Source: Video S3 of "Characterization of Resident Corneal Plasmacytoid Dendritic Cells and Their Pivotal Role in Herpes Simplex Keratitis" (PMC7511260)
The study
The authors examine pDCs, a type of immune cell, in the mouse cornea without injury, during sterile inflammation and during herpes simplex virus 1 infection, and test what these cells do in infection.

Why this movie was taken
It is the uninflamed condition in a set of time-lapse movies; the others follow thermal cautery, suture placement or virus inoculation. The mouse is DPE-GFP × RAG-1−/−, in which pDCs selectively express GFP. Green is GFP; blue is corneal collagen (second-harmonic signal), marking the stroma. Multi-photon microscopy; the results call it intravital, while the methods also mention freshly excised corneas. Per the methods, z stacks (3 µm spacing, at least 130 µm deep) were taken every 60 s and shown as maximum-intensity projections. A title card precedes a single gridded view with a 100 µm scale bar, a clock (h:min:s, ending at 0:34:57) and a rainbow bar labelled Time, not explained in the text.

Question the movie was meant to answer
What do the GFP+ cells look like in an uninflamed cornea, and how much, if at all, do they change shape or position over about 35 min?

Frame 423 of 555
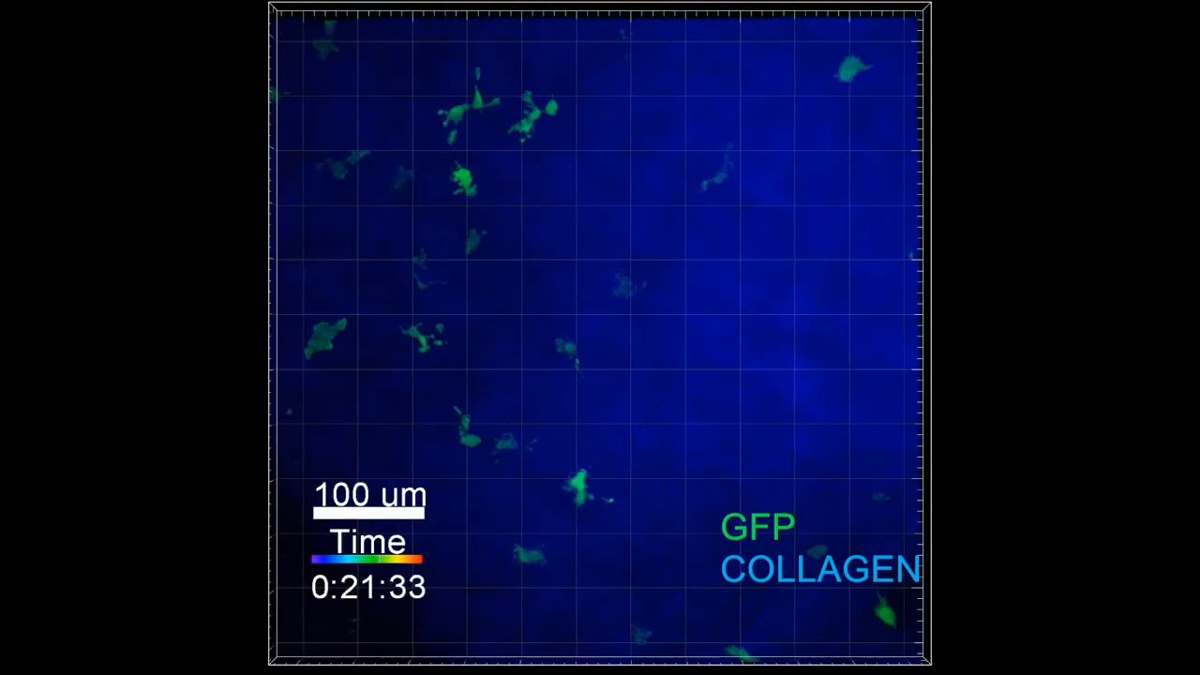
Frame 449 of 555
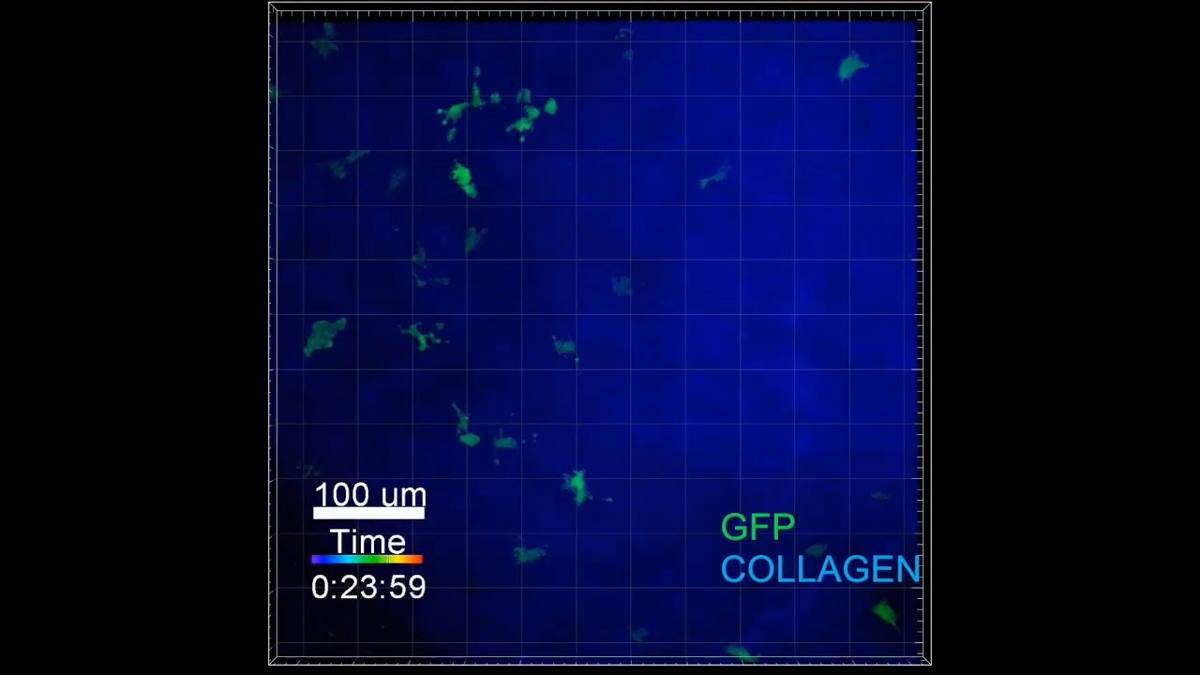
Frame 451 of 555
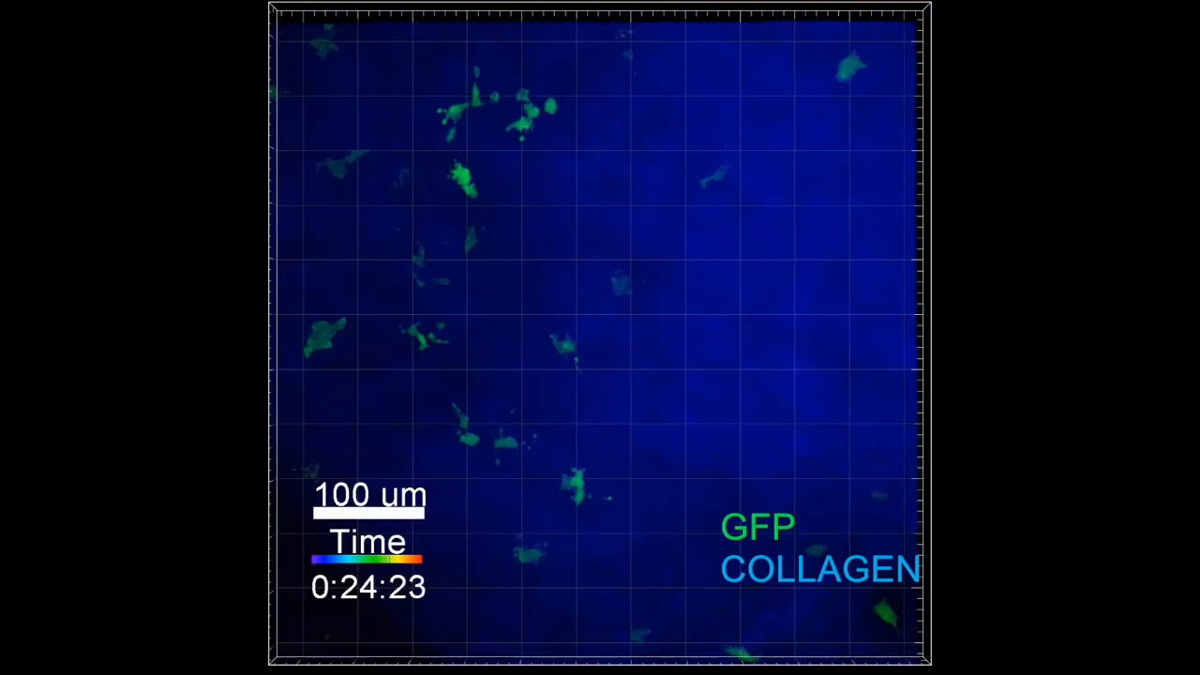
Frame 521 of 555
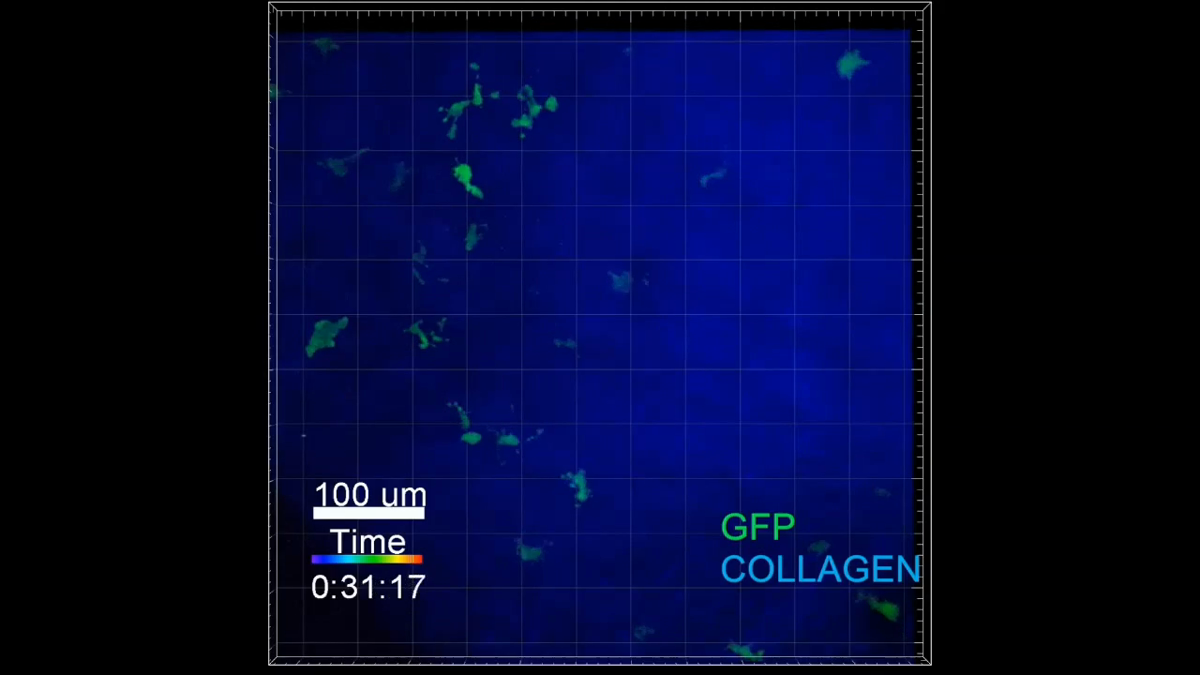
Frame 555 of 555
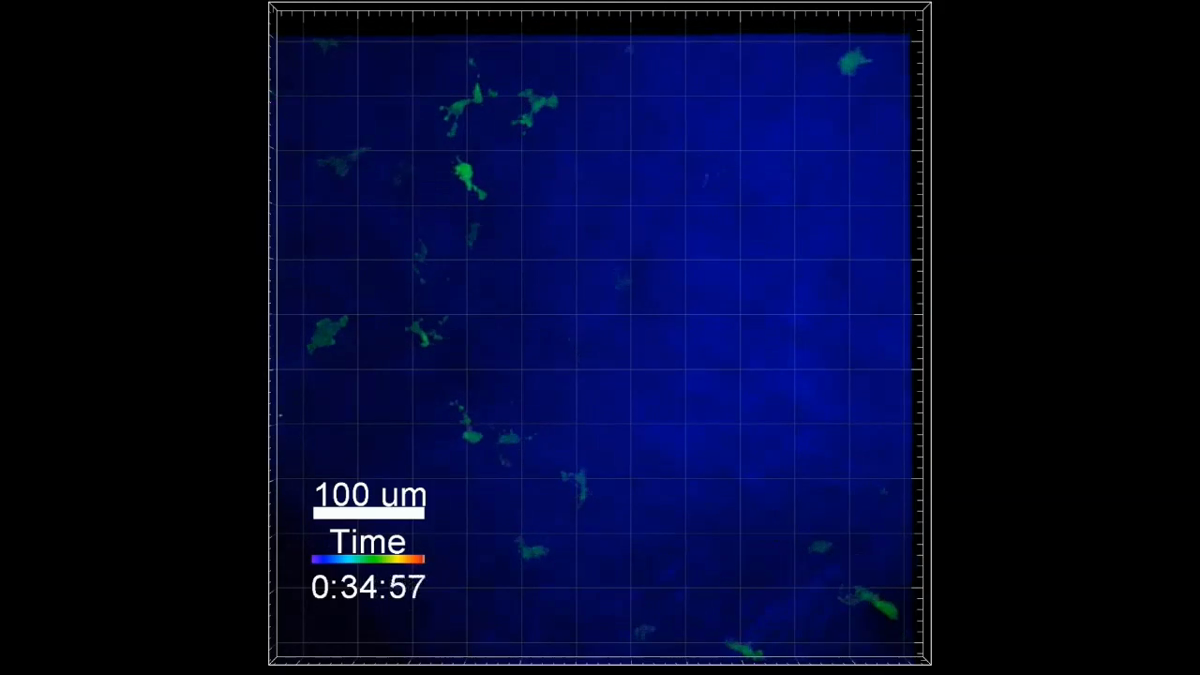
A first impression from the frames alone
One anchored pDC builds a knob-and-stalk extension over about 15 minutes. Seen: the compact lobed cell (2:26 to about 18:42) lengthens downward, its lower end narrows into a neck with a rounded tip, and by 34:57 a thin stalk carries a knob while the upper body stays among the same neighbours. The change is gradual and the cell stays bright while dimmer cells flicker. Inference: this is real protrusion. A knob on a thin stalk is not the usual form of a flat leading lamella. It could be slow probing of a gap between lamellae, a tip gripping matrix or an unlabelled partner, the start of migration with the bulk still to follow, or a bleb. GFP alone cannot tell these apart.

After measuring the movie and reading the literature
Resting corneal pDC slowly grows a knobbed process
In an uninjured mouse cornea, one immune cell that stays in place pushes out a rounded lobe over about 16 minutes that ends as a knob on a thin stalk, a shape already known for these cells but here seen forming once.

The deciding test, following this cell through the raw depth stacks, cannot be run on a projected movie, and this is one cell: the full sequence is seen in 1 of 4 cells or groups that I enlarged in the movie, and in full in 0 of 3 other time-lapse movies.

Within those limits the outgrowth is there. For the first 15 min a bright plasmacytoid dendritic cell in uninflamed cornea is a compact lobed body. A dimmer lobe then emerges at its lower right while a thinner process on the left withdraws. The lobe stays broad until about 30 min, acquires a neck, and only in the last minute and a half becomes a thin stalk with a small knob. The lengthening is gradual, the final thinning is not.

Measured against neighbours, the tip moves out about 12 µm in 16 min, uncertain by about 3 µm, while the opposite edge stays put. The longest dimension rises from 30-34 to 45 µm. In-plane drift of similar size early on left the tip measure flat.

Some measurements go the other way. The body lost more signal than the lobe gained, the neighbouring cluster lost about 30%, and cells appear and fade with depth. The thinning into a stalk may therefore partly be dim material dropping below display level. A neighbouring cell's knobbed processes hardly change, so general remodelling is not shown.

The form is not unusual. Neighbours bear round-tipped stubs, the naive static stack shows lobes joined by thin stalks, and the paper describes 'round-ended, stub-like, extensions' and shows them in Fig. 1F-G. The first reader's remark that a knob on a stalk departs from the usual form does not hold for this cell type. Looser parallels are a lower-right cell that extends and withdraws processes and an object in the HSV-1 movie that draws out a beaded thread but may be two cells.

The paper tracks cells as spots, reports subtle movement in naive corneas, and plots no process dynamics in Fig. 2. Extension by anchored dendritic cells is known in skin. I found no description for corneal pDCs in a limited search.

Best reading: ordinary remodelling of a known kind of process (about 75%). What is seen is the outgrowth with a fixed back edge; that it is active protrusion is inferred; cause and function are untested. Plotting process length and volume for every cell in the raw naive and inflamed stacks would show whether this is common.

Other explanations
1. Depth drift or dimming reveals or trims a process already there (about 14%). For: cells appear at the left and fade at the right; cluster and lower-mid cell dim late. Against: progressive tip movement, simultaneous retraction of another process, stack stated to be at least 130 µm deep. Needed test, raw z data, cannot be run.
2. Second cell beside or behind (about 5%). For: lobe dimmer than body. Against: it emerges from the cell edge and stays connected; total GFP does not rise, but total is weakened by field dimming.
3. Bleb or fragmentation, possibly light damage or excised tissue (about 6%). For: rounded tip, Methods mention excised corneas. Against: about 16 min of growth into a stalk is slow for a bleb (established knowledge); body remains one piece.
4. Start of migration: a sub-reading of the best explanation; the body did not follow before the movie ended. Cannot tell.

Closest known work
Nearest: PMC7511260 (opened; source): same cells and same round-ended processes, static. Left as new: seeing one form in time, in one cell.
PMC2583051 (opened in passages): sessile Langerhans cells occasionally move dendrites (dSEARCH); non-displacing dermal DCs extend pseudopods at about 2.5 µm/min up to 50 µm toward parasites. Same: extension without body displacement. Differs: conventional DCs, skin, faster, parasites present.
PMC7227427 (opened in passages): naive ocular-surface cDCs elongated, long-dendrite, relatively static. Same tissue, different cell; no growth of a single process in the passages read.
PMC9648966 (opened in passages): bone-marrow pDCs, motile at rest, arrested and elongated in malaria. Same cell type, other tissue and state.

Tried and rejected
In-plane drift: template matching on neighbours; extension remains, with about 3 µm uncertainty. Spliced frames: each image lasts 4 video frames; a larger global change at frame 511 leaves this cell continuous. Morphological-opening core rejected as a body position because it jumps when the neck is cut; fixed-point tip and back used. Saturation: maximum green 160-194, falling slowly. Not rejected: depth drift and dimming as part of the late thinning. The lower-right cell as a second case was downgraded: it extends and withdraws processes but changes abruptly between frames 507 and 515, dims, and lies at the field edge. The HSV-1 object was downgraded: it looks like two blocks at frames 300-340. First frame-reading attempt failed.

